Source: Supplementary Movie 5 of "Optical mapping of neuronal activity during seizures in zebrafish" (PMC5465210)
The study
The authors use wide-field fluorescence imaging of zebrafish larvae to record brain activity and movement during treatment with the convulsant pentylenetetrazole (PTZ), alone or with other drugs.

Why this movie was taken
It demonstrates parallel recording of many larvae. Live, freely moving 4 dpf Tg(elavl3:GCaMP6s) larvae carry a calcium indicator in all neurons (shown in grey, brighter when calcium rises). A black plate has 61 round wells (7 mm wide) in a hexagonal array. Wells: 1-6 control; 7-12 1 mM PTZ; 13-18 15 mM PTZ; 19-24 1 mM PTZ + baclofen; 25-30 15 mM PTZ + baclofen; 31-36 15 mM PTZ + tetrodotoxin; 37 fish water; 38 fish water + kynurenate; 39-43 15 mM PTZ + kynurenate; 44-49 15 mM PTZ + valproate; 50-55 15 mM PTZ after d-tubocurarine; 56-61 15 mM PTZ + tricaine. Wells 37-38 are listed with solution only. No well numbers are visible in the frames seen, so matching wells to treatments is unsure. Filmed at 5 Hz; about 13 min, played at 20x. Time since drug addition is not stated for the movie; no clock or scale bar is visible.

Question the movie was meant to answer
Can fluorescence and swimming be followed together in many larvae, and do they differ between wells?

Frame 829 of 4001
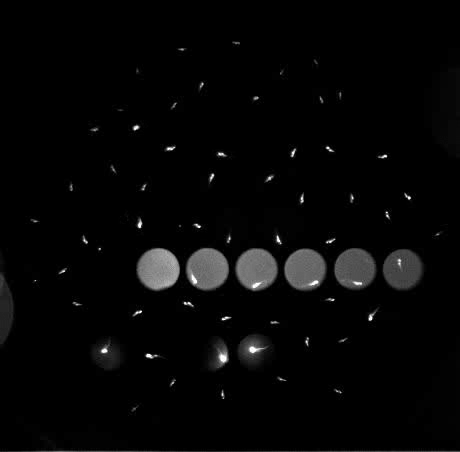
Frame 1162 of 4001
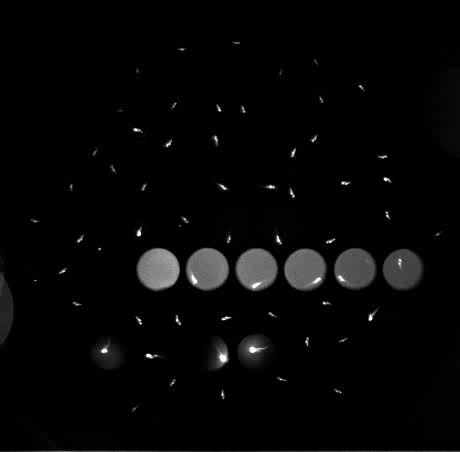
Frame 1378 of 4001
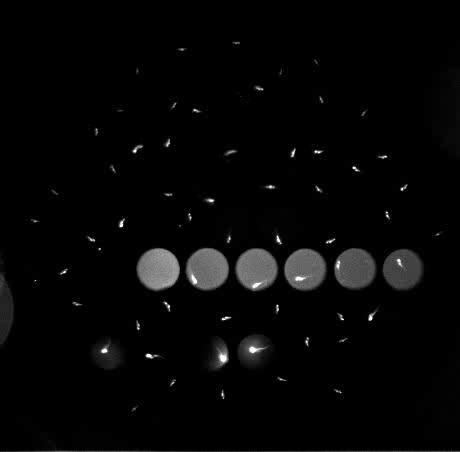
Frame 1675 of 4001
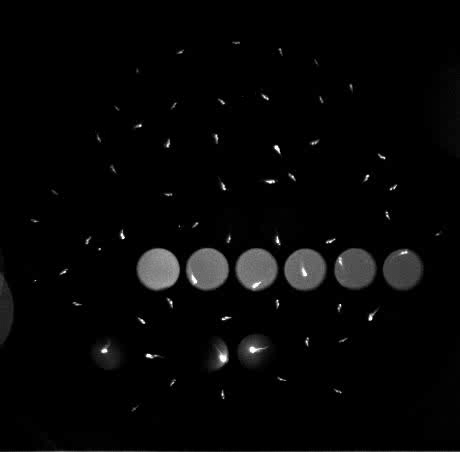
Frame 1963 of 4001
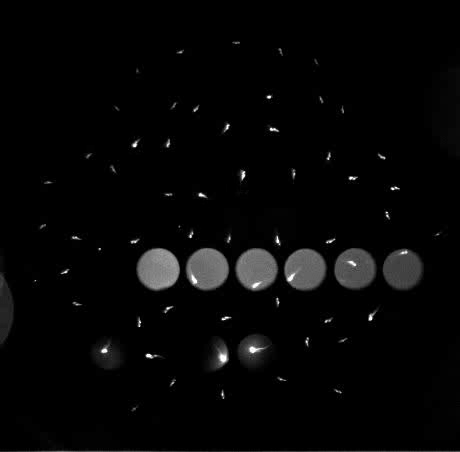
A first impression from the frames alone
Regular burst-and-pause calcium and movement rhythm with baclofen. Seen: these larvae move in short clusters separated by pauses, brightening with each and fading in a fixed pose. Per the notes, transients are typically 24-39 s apart, with 8-33 pauses over 10 s per larva against 0-14 without baclofen, where larvae range from almost continual movement to near immobility. Inference: GABA-B activation may impose a longer refractory period and convert variable seizure behaviour into a slow oscillator instead of suppressing it. Six larvae per group and inferred identities limit this.

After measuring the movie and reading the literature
Baclofen makes drug-induced fish seizures come in bursts
On one plate, all six young fish given a strong convulsant plus baclofen showed separate bursts of brain activity and swimming followed by still, fading pauses, and five of the six did so at fairly regular intervals of about 20-40 seconds, whereas fish given the convulsant alone moved nearly constantly or erratically.

Zebrafish larvae in a high dose of the convulsant PTZ seize. On this plate six had 15 mM PTZ and six had PTZ plus baclofen, a GABA-B agonist. The first reader was unsure of the wells; Figures 6a and S4 settle them as 13-18 and 25-30.

What could not be tested comes first. There is no antagonist, dose series, baclofen-only well, second plate or early footage, and no other movie has baclofen. The cause is therefore inference.

The pattern itself is real. In 6 of 6 baclofen larvae the animal brightens, thrashes for typically 4-12 s, stops, and dims by about a third with a 5-10 s time constant while still. In 5 of 6, bursts recur more regularly than dead-time chance, at medians of 20-41 s; well 27 is quiet for six minutes and irregular. With PTZ alone three larvae move for much of the time and three have long near-still spells. Pauses over 10 s number 8-34 against 0-18 (p=0.016), with overlap. Movement-interval variation is lower (p=0.009). Fluorescence variation, peak size and burst-triggered brightening separate all six from all six (p=0.002). Paralysed wells are flat and larvae are not synchronised, so a lamp, focus or handling artefact is unlikely.

Several measurements go the other way. Calcium-peak intervals alone are no more regular (p=0.24), episode durations do not differ, and one PTZ-alone larva looks regular under one merging setting. At 1 mM PTZ baclofen has no detectable effect, and some larvae without it burst and pause with above-chance regularity.

The mechanism needs narrowing. A head-fixed larva in PTZ alone has events at a median of 25 s, though less regular (CV 0.53, one larva), and the authors describe regular pacing in PTZ alone. So baclofen does not clearly create the tempo. Nor does burst size predict the next pause, except perhaps in well 27; instead, in 4 of 6 larvae longer pauses precede larger bursts, but not in the two most regular. I infer that baclofen keeps the brain in an existing self-ending burst regime or delays progression to continual or exhausted seizure. These cannot be told apart here.

The source reports mean fluorescence and velocity, which hide the timing. The nearest paper opened, PMC6441889, shows baclofen restoring discrete ictal events in slices; PMC7984206 found that GABA-B blockade made cortical slow waves more regular, against a simple prediction. What is left as new is the timing in swimming larvae: one plate, six larvae.

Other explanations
1. Stage difference (25-30%): after about an hour the PTZ-alone larvae may have moved into near-continuous or exhausted states while baclofen delays progression. For: wells 14, 16, 18 are near-still for minutes then erupt; Movie 1 has the rhythm without baclofen. Untestable here; overlaps with the main account.
2. Chance, six larvae per group on one plate (about 8%). For: uncorrected p 0.009-0.026, calcium-interval CV p=0.24, nothing at 1 mM. Against: complete separation of three fluorescence measures.
3. Detection bias in interval CV: partly true, since episodes merge in constantly moving wells 13, 15, 17 and well 13 can look regular with a 10-s gap. Fluorescence measures do not depend on merging, except the burst-triggered rise.
4. Pose, focus or display artefact (<3%). Against: gradual fade with little centroid shift, paralysed wells flat. Display gamma of this movie is unknown, so percentages are not true dF/F.
5. Muscle relaxation by baclofen with ongoing brain activity. Against: fluorescence falls in pauses.

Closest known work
Nearest: PMC6441889 (opened, passages): mouse slices in 0 Mg or 4-AP; baclofen suppresses hippocampal late-stage bursting and brings back discrete tonic-clonic events, crediting Swartzwelder 1987 (not opened) for the switch. Same: baclofen yields separate events. Differs: slices, other convulsants, no behaviour. Left as new: timing in freely swimming larvae with PTZ.
PMC5465210 (opened): source; larger mean fluorescence with baclofen, rhythm not reported; cites an electrode study (not opened) in which baclofen increased seizure amplitude.
PMC7984206 (opened, passages): GABA-B blockade lengthens Up states and increases regularity of cortical slow waves; the regularity sign is opposite to the proposed mechanism.
PMC6424556 (opened, passages): PTZ larvae, 1-2 large brain-wide calcium events per minute without baclofen; similar tempo.
PMC7099654 (opened, passages): cites baclofen stopping 4-AP paroxysms in human cortex; opposite direction.
PMC9041662, PMC8277967, PMC3544809 (opened, word search): no mention of baclofen.

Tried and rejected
Calcium-peak interval CV: no group difference (p=0.24), partly because pose contaminates peaks in moving larvae. Autocorrelation peak height: no difference (p=0.94). Episode duration: no difference (p=0.24 longest, 0.52 median). 1 mM PTZ with or without baclofen: no difference, and wells 8 and 11 without baclofen have 25 pauses each and above-chance regularity, so burst and pause is not unique to baclofen. Post-burst refractoriness: not found. Pause-before-larger-burst: absent in the two most regular larvae, 25 and 30; a post-hoc test. KYN and VPA wells: moving larvae have CV 0.55-1.47 and rise 1.02-1.18, excluding KYN well 43 (3 events, CV 0.22); KYN tracking on a bright background is poor. Movement before calcium peaks: 90-100% in baclofen larvae against 24-78% by chance, but chance is near 1 in constantly moving wells, so the groups cannot be compared. Movie 1 timing assumes its stated 15 min and a gamma of 0.4.

